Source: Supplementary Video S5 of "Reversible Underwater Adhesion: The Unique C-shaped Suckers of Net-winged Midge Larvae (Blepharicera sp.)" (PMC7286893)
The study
The authors examine how larvae of Blepharicera sp., collected from streams in Hsinchu, Taiwan, hold on to surfaces in fast water. Each larva has six sucker discs on its ventral side. They use light and electron microscopy, filming of live larvae and centrifugal tests on different substrates.

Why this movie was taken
To make fluid visible near a working sucker. Red ink was added to the fluid and a sucker was recorded with a CCD camera under a stereomicroscope; red or orange shows ink and is not a molecular marker. Single panel, close view of one sucker that is attached to a surface. From inside out the paper names a central hole (about 47 µm radius), wrinkled surface, inward setae and outer fibers; the whole sucker is about 195 µm in radius. Each sucker also has a nick, and six sensilla on the rim of the wrinkled surface. No genotype or treatment besides the ink. No printed clock or scale bar; frame interval not stated.

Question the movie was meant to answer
Where does the inked fluid go, relative to the sucker, while the sucker is attached?

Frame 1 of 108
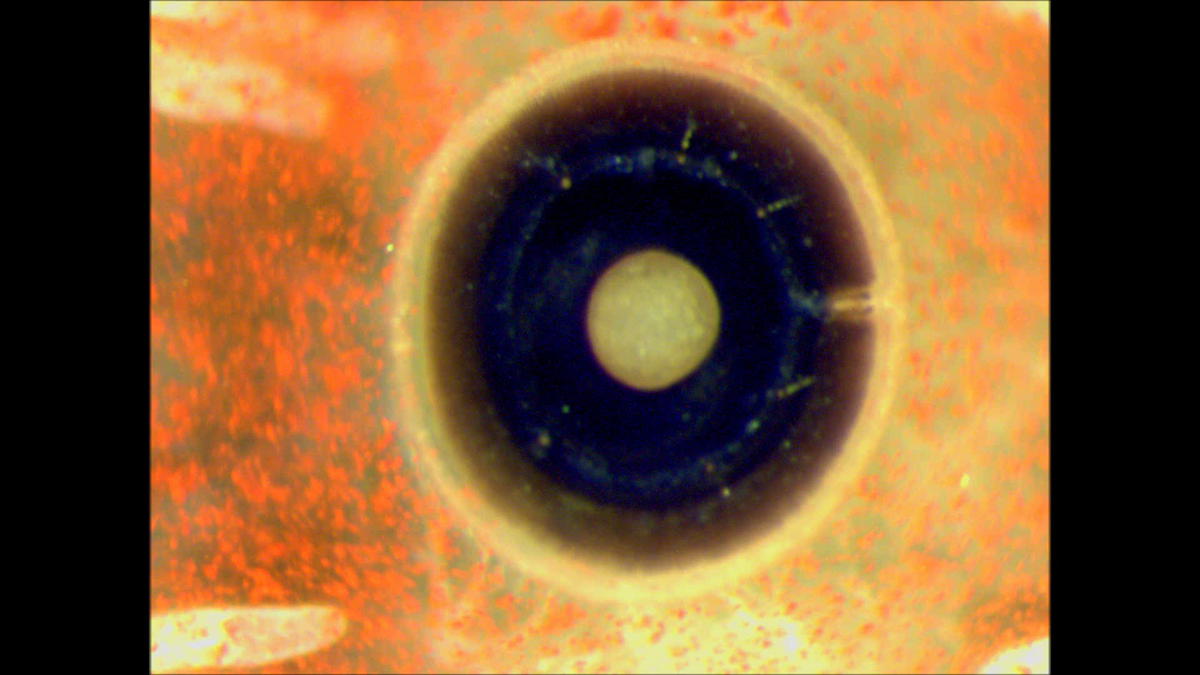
A net-winged midge larva is holding on with one of its six ventral suckers, seen face-on through the surface it grips. The sucker is a cuticular disc with a flexible fringe of outer fibers, then inward-pointing setae and a wrinkled contact surface around a central hole. In blepharicerid larvae generally, muscles raise a piston above that hole, lowering the pressure in the sealed cavity so that outside water presses the disc down. In a related genus the outer fringe touches the surface but lies outside the seal, which is made farther in at the disc's rim, and the notch opens just before release (PMC8565926). The inked fluid tests that seal: ink passing under the disc, through the nick or into the hole would reveal a leak or a pumping route.

At this moment the sucker appears attached and sealed. Its margin is a continuous, nearly circular band, and clumped ink crowds up to it, most densely on the side opposite the nick, without visibly crossing. The central hole is pale and ink-free, while the nick shows as a narrow, pale radial break in the dark outer zone, with no ink evident in it. Short rods along the wrinkled surface's rim are probably sensilla, placed to sense contact. The dark cuticle could hide a thin film of ink, and one frame cannot show flow.

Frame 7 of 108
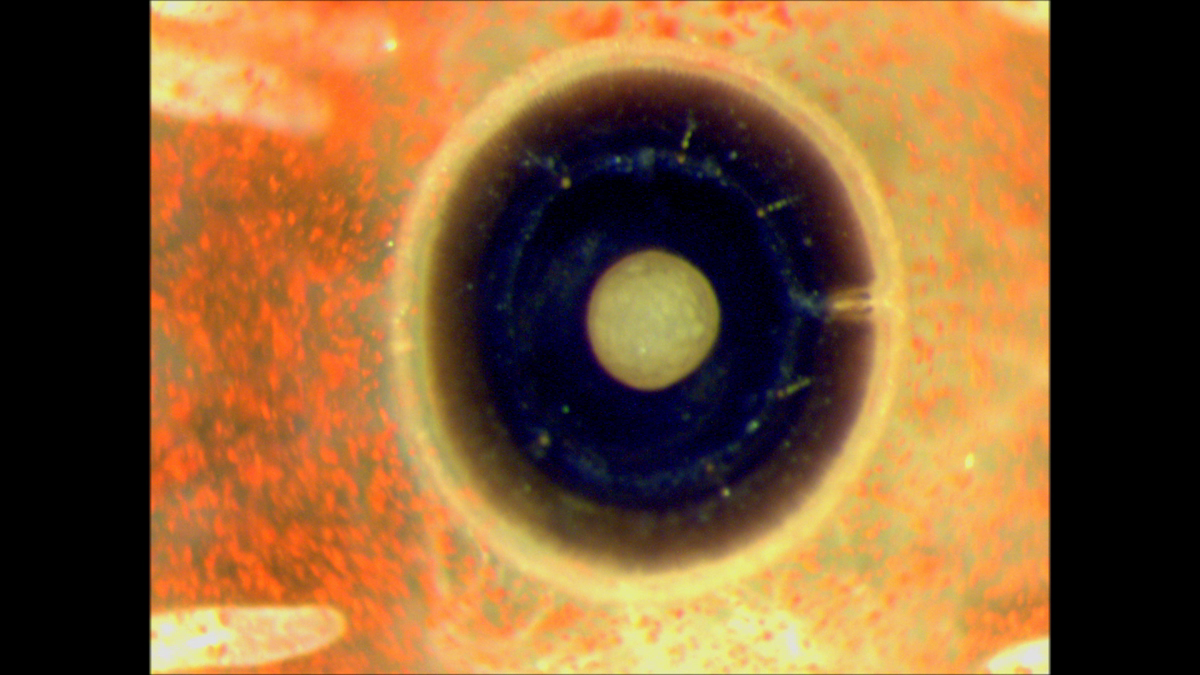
The sucker keeps its grip while inked water streams past it. On both flanks, opposite the nick and on the nick side, ink moves in the same direction, across the disc at right angles to the nick's axis, so one current is parting around the sucker. Each new image carries ink about 3 µm close to the fringe and about 7 µm farther out, as drag from a stationary disc would produce. A small bright particle on the nick side is carried about 13 µm this way, roughly parallel to the rim and slightly outward. None of this ink visibly crosses the fringe, enters the nick or reaches the central hole, so there is no sign of inflow so far.

The rim, nick, sensilla and outline of the hole stay in place, which fits steady holding rather than a release or reattachment. The speckled floor seen through the hole, probably the piston or tissue behind it, shifts by about a micrometre relative to the rim. That is too small for a pumping stroke, and part of it could be image compression in the first frame. A static seal cannot show whether suction is being actively renewed.

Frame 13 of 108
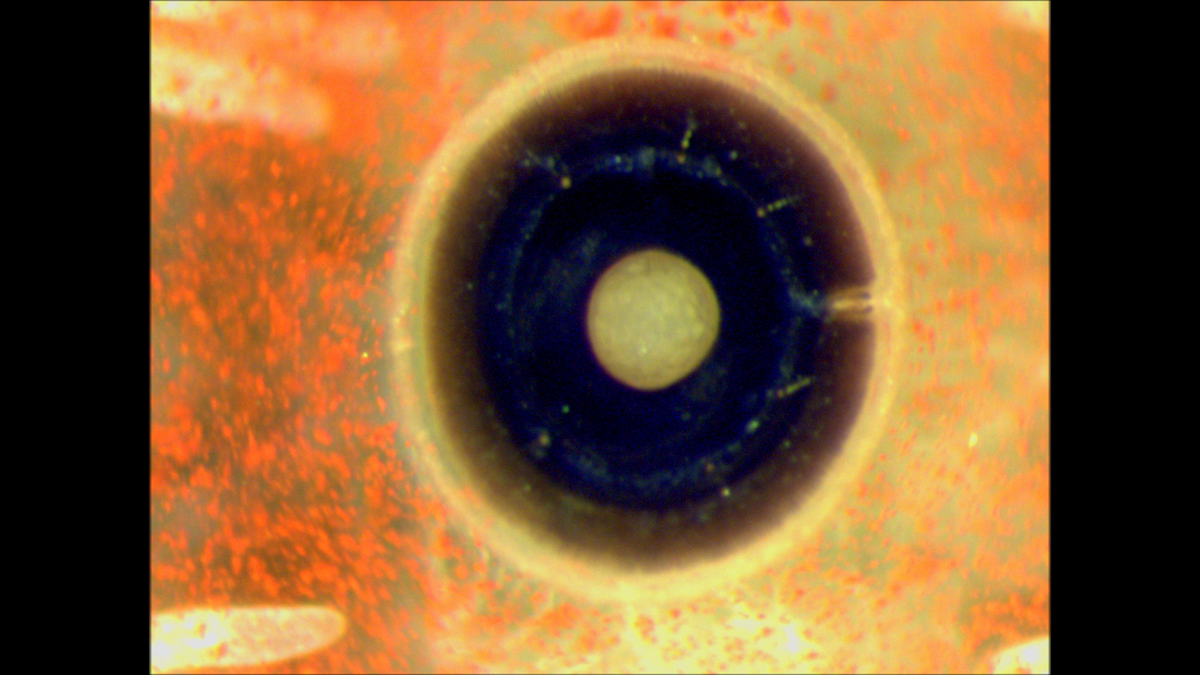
The sucker goes on holding while the current carries ink around it, without any visible exchange across its margin. On the side opposite the nick, clumps slide along the fringe at about 2 µm per new image beside it and 6–7 µm farther out, and many look drawn out along the curve of the disc. Suction through a leak should instead draw the ink radially inward. On the nick side the stream runs the same way at a similar pace, and the bright particle rides it for about 16 µm roughly parallel to the rim, still approaching the level of the nick and not turning toward the disc.

The nick, sensilla and hole outline remain fixed, and the hole stays free of ink. The speckled floor of the hole creeps about half a micrometre toward the nick relative to the rim. This supports a slight shift of the piston or the tissue behind it, although it is far from a stroke. The larva could be holding a low pressure passively or by sustained muscle tension; this view cannot separate the two.

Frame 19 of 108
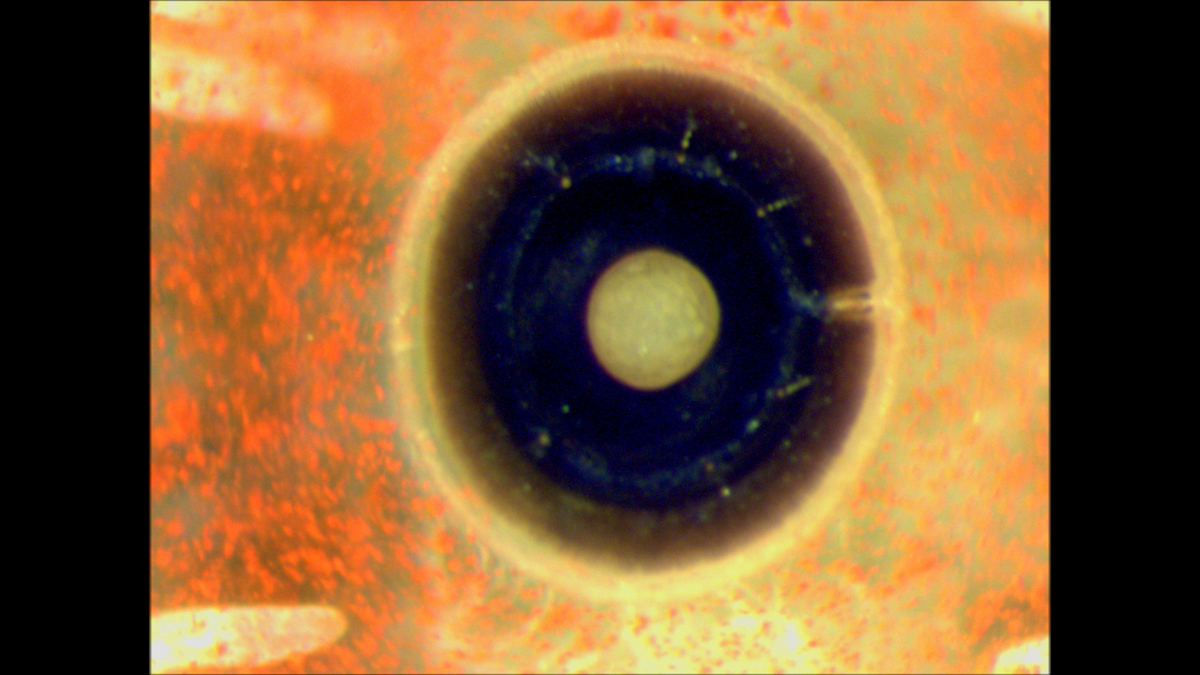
The sucker is still holding with its seal intact, while the current keeps carrying ink past both flanks. Opposite the nick, an elongated clump beside the fringe advances about 7 µm along the rim at an unchanged gap of about 15 µm, and ink farther out moves two to five times as fast as the ink nearest the fringe. Because the sensilla and rim stay sharp and in place, it is the fluid that moves.

A small bright particle near the fringe fades almost where it was, and a fainter one then appears about 40 µm farther out. Neighbouring ink covers only 1–7 µm between images, so these are almost certainly two particles, and the pair is no evidence of movement away from the sucker.

On the nick side, the bright particle dims slightly as it travels another 17 µm roughly parallel to the rim, and a clump close to the fringe drifts toward the mouth of the nick. The nick and central hole remain free of visible ink. This again favours a bath current over suction through a leak, though very slow seepage beneath the dark cuticle would go unseen.

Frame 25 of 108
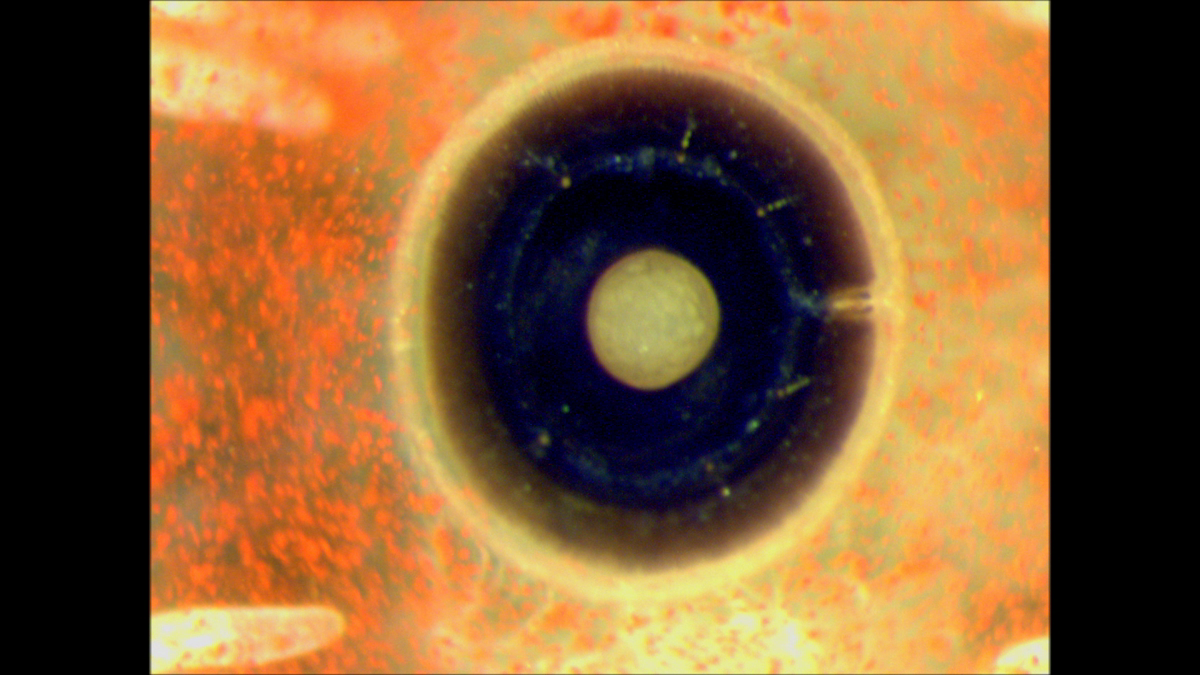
The sucker goes on holding, and the ink outside still gives no sign that water is being drawn under it. Opposite the nick, a short band of ink that points toward the fringe looks like a candidate for inflow, but it does not advance inward: the whole band slides about 7 µm along the rim, at much the same pace as the ink around it. The clumps here are therefore suspended in the moving water and have not settled.

On the nick side, the small bright particle brightens and travels about 15 µm, still parallel to the rim, so a change of tilt or depth probably explains the brightening. Closer in, a compact clump reaches the mouth of the nick about 13 µm outside the fringe. This is where water drawn through the nick should bend its path, yet it keeps moving along the margin.

The fringe, nick, sensilla and clear central hole are unchanged in outline, consistent with a held seal and a closed nick. The speckled floor of the hole continues its very slow creep toward the nick, well short of a pumping stroke.

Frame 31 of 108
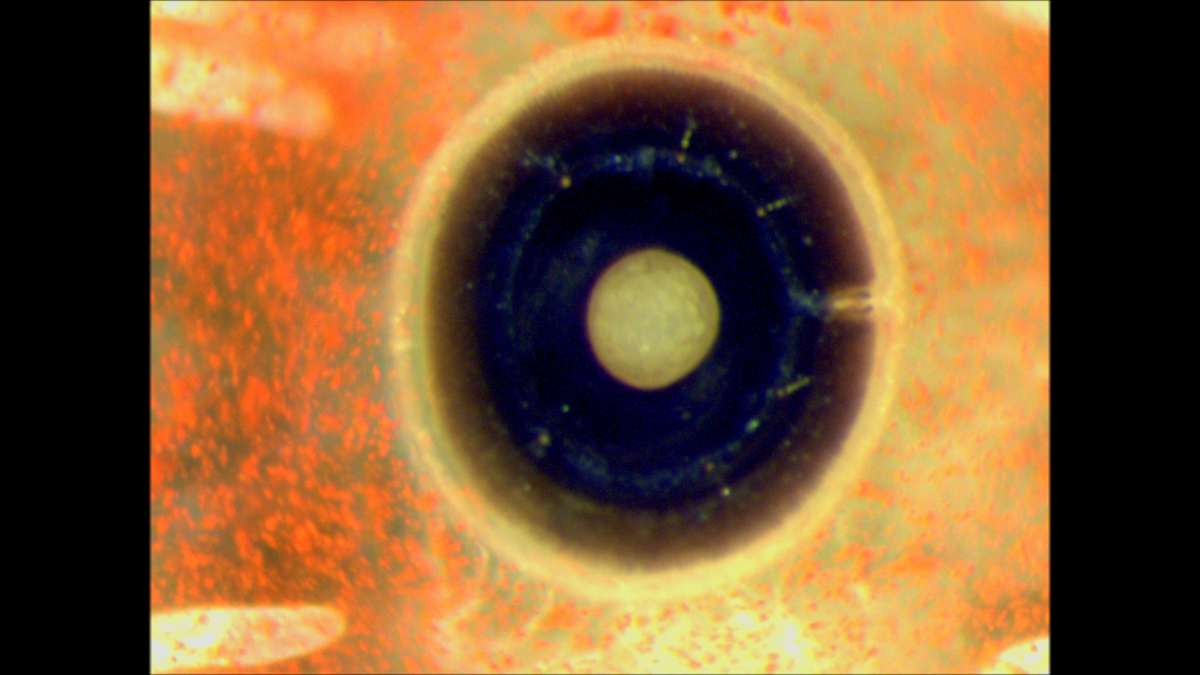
The sucker keeps the nick closed to the fluid outside while ink is carried straight past its mouth. A compact clump about 12–13 µm outside the fringe, level with the nick as the interval begins, moves about 10 µm along the margin and leaves the nick behind without turning in or closing its gap. This is the most direct test so far of the nick as an entry route, and it shows no inflow there.

Opposite the nick, ink drifts in the same direction at about 3 µm per new image near the fringe and about 6 µm farther out. The short band that pointed at the fringe goes with it, about 8 µm along the rim, loosening without any ink appearing inside the margin. The small bright particle on the nick side fades and is lost, still on a course parallel to the rim.

The rim, sensilla and clear central hole stay in place and sharp, so the motion belongs to the surrounding current rather than to a stroke of this sucker. The recording shows each image for three frames, so the apparent pauses in the ink are not pauses in the flow.

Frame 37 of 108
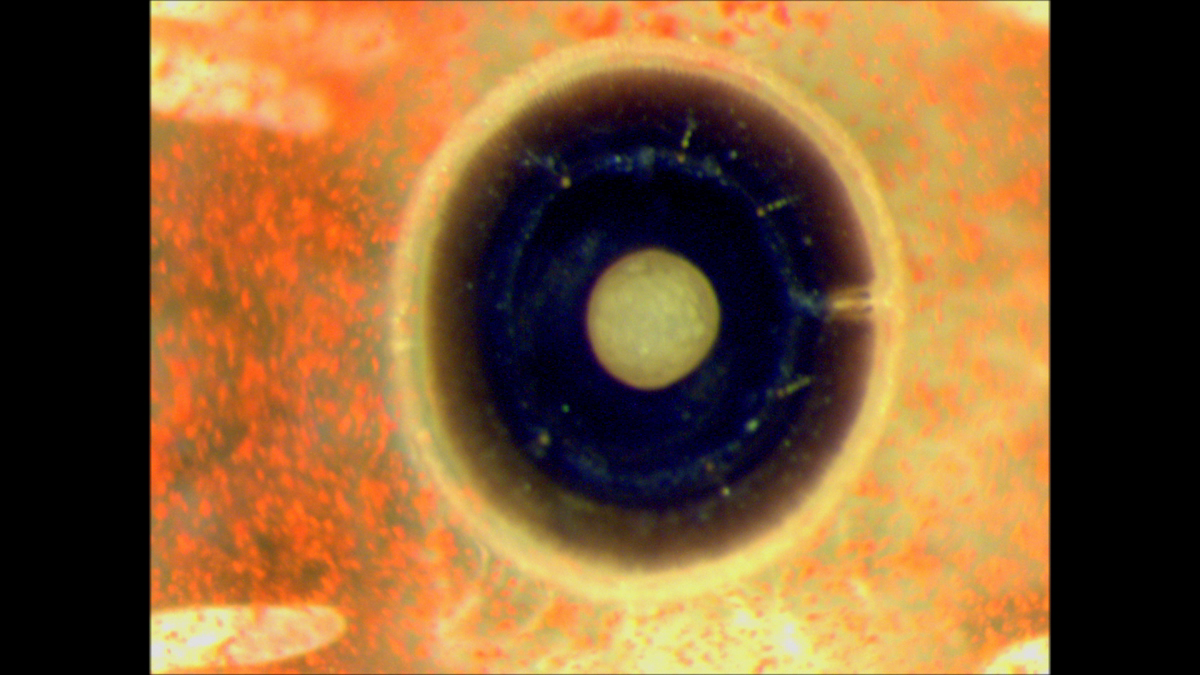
The sucker holds its seal while ink slides along its margin rather than toward it. Opposite the nick, a few elongated clumps shift in the same direction, roughly parallel to the adjacent rim. The one nearest the fringe moves least and keeps its distance from the disc, and ink about 100 µm out moves roughly twice as fast. Drag from the stationary rim and nearby surface probably slows the fluid there. On the nick side the stream runs the same way, and the clump that passed the nick's mouth travels on about 9 µm, following the curve of the margin. Suction through a leak should instead bend these paths inward.

Each image is repeated for three frames, so the ink's small steps are a steady drift sampled at intervals and not bursts of flow.

The fringe, nick and sensilla stay fixed, and no ink becomes visible in the nick or central hole. The floor seen through the hole shifts by about a micrometre relative to the rim, which is too little for a stroke but suggests that the piston or tissue behind it is not entirely still. Seepage under the dark cuticle remains untested.

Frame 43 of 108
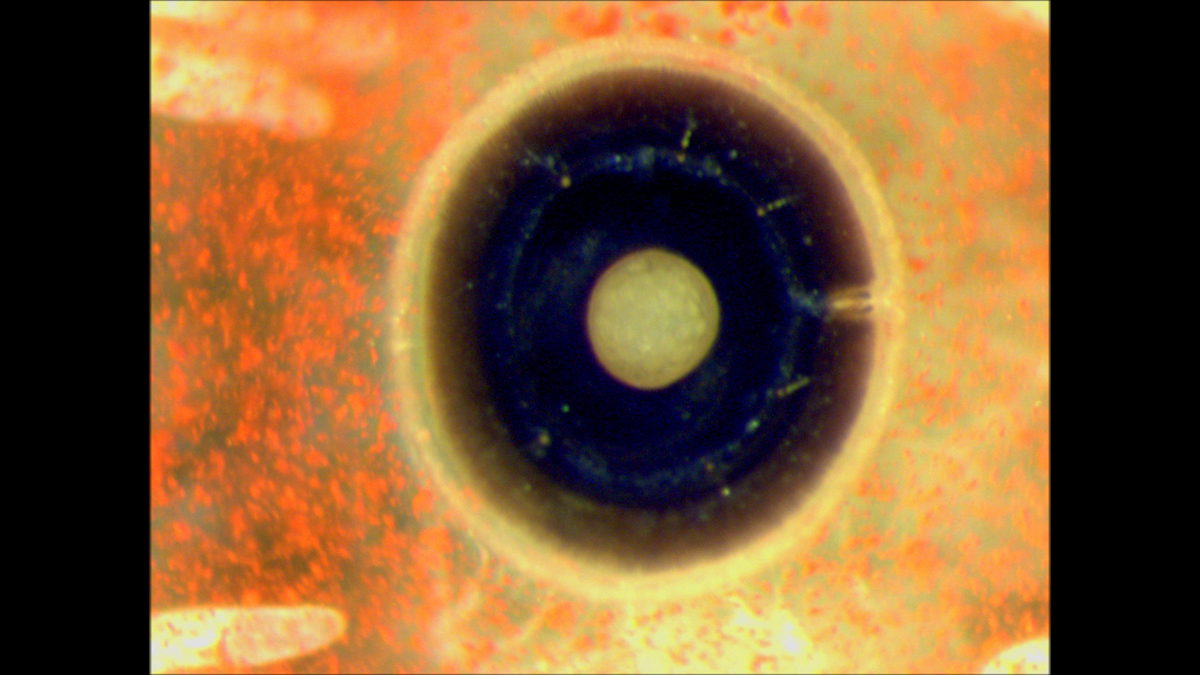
The sucker is still sealed, but the floor seen through its hole makes a small twitch. Between frames 40 and 43 the speckled floor jumps about 1.5 µm relative to the rim, several times faster than its earlier creep, while the hole's outline, the nick and the sensilla hold their places. The moving part is probably the piston or the tissue behind it, shifted by a brief change in muscle tension. The shift is sideways and tiny compared with the hole's 47 µm radius, and movement toward or away from the surface could not be seen well in this view, so it is not evidence of a pumping stroke.

The fluid beside the disc shows no matching surge. Opposite the nick, an elongated clump close to the fringe creeps about 6 µm parallel to the rim and keeps its gap, while another farther out moves the same way about two to three times as far, as drag near a stationary sucker would produce. On the nick side the stream also keeps to the margin.

No ink appears in the nick or hole. The larva therefore keeps its attachment through this movement without visible inflow.

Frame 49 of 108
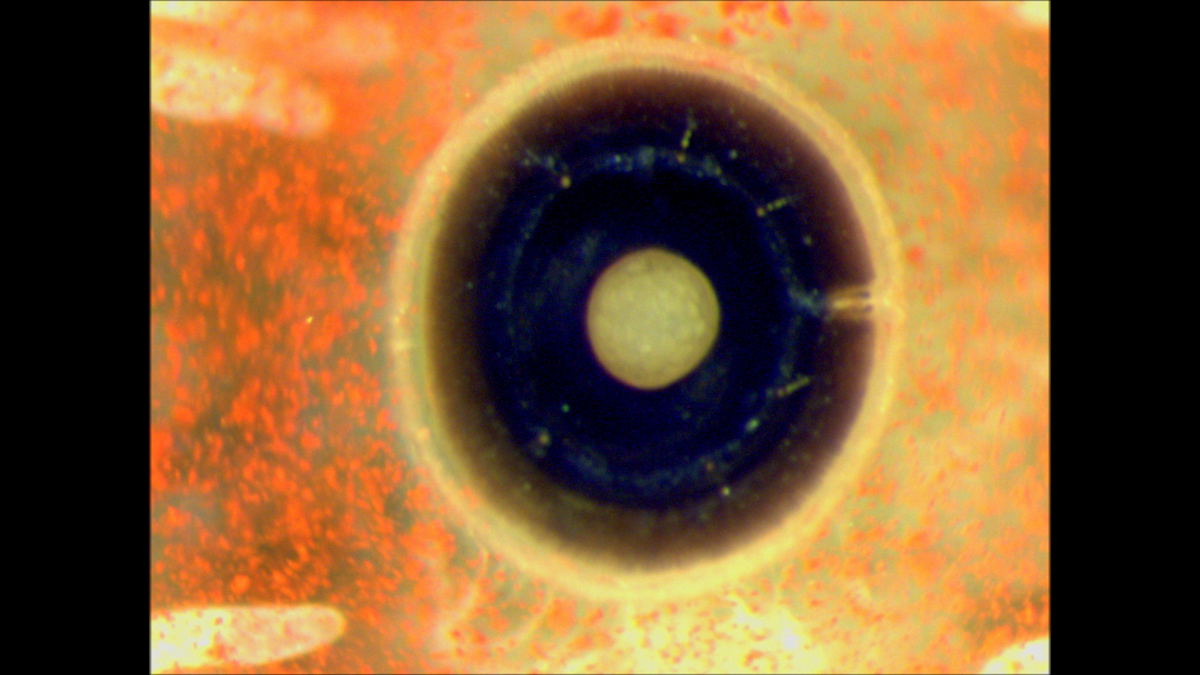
The sucker goes on holding while the inked water creeps past its margin, with no sign of being pulled beneath it. Opposite the nick, a small elongated clump beside the fringe advances about 6 µm, parallel to the rim and without closing its gap of about 15 µm, while ink farther out moves the same way and goes about twice as far. This repeats the sheared drift described earlier, which is what drag from a stationary disc and the nearby surface would produce. A bright speck appears among the ink at the end, with no position just before to link it to, so it is probably a particle turning or changing depth and says nothing about outflow.

The nick, sensilla and hole outline have not changed, and neither the nick nor the hole shows ink. On the nick side, the clump that earlier passed the nick's mouth moves about 7 µm farther along the margin, still about 13 µm outside it. With the twitch of the hole's floor over, the seal holds without visible inflow, though slow seepage or internal pressure changes cannot be excluded.

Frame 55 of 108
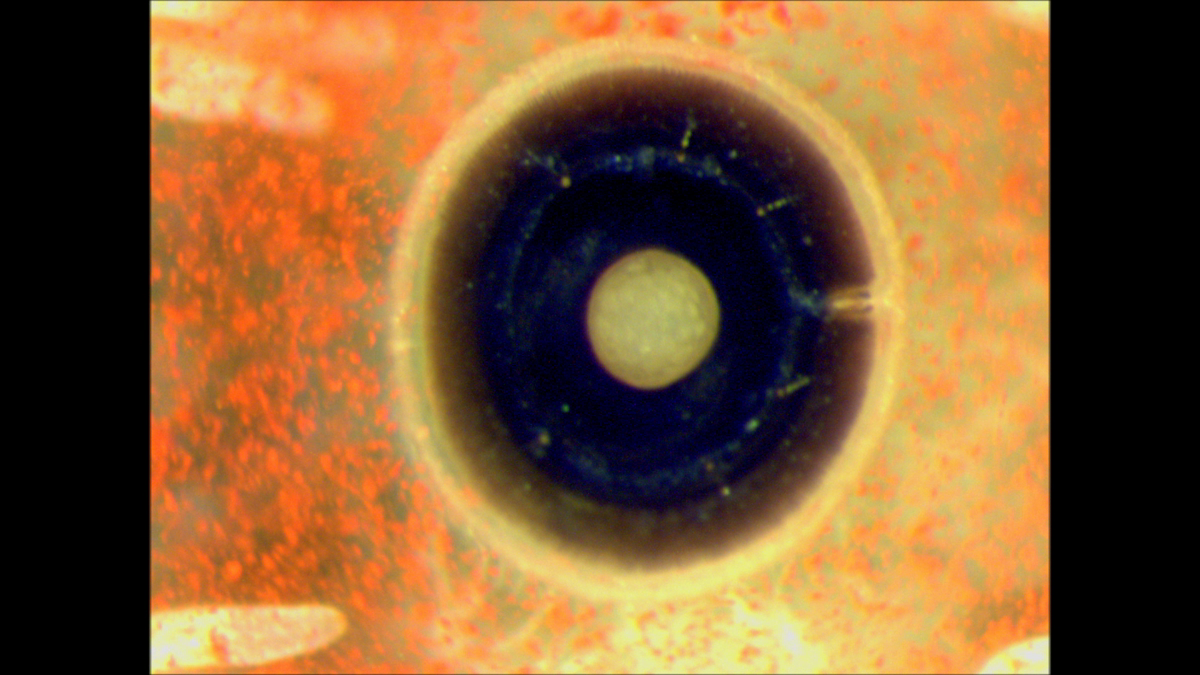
The sucker keeps its seal, and the water on both sides of it follows paths that bend around the disc rather than going under it. Opposite the nick, the elongated clump next to the fringe creeps about 6 µm farther along the rim at an unchanged gap. A rounder clump farther out on the same flank, nearer the side the current comes from, moves farther on an oblique course that follows the local curve of the margin. On the nick side, the clump that passed the nick travels about 9 µm along the margin with its gap almost unchanged, and ink farther out streams the same way faster. Fluid slipping past a fixed obstacle would do this; inflow through a leak should pull clumps on both flanks toward the disc.

The bright speck noted earlier fades almost in place although the ink around it drifts. It is probably a particle very close to or touching a surface, and not fluid leaving the sucker.

The nick stays narrow, the sensilla fixed and the hole clear of visible ink, so the larva shows no release or pumping stroke.

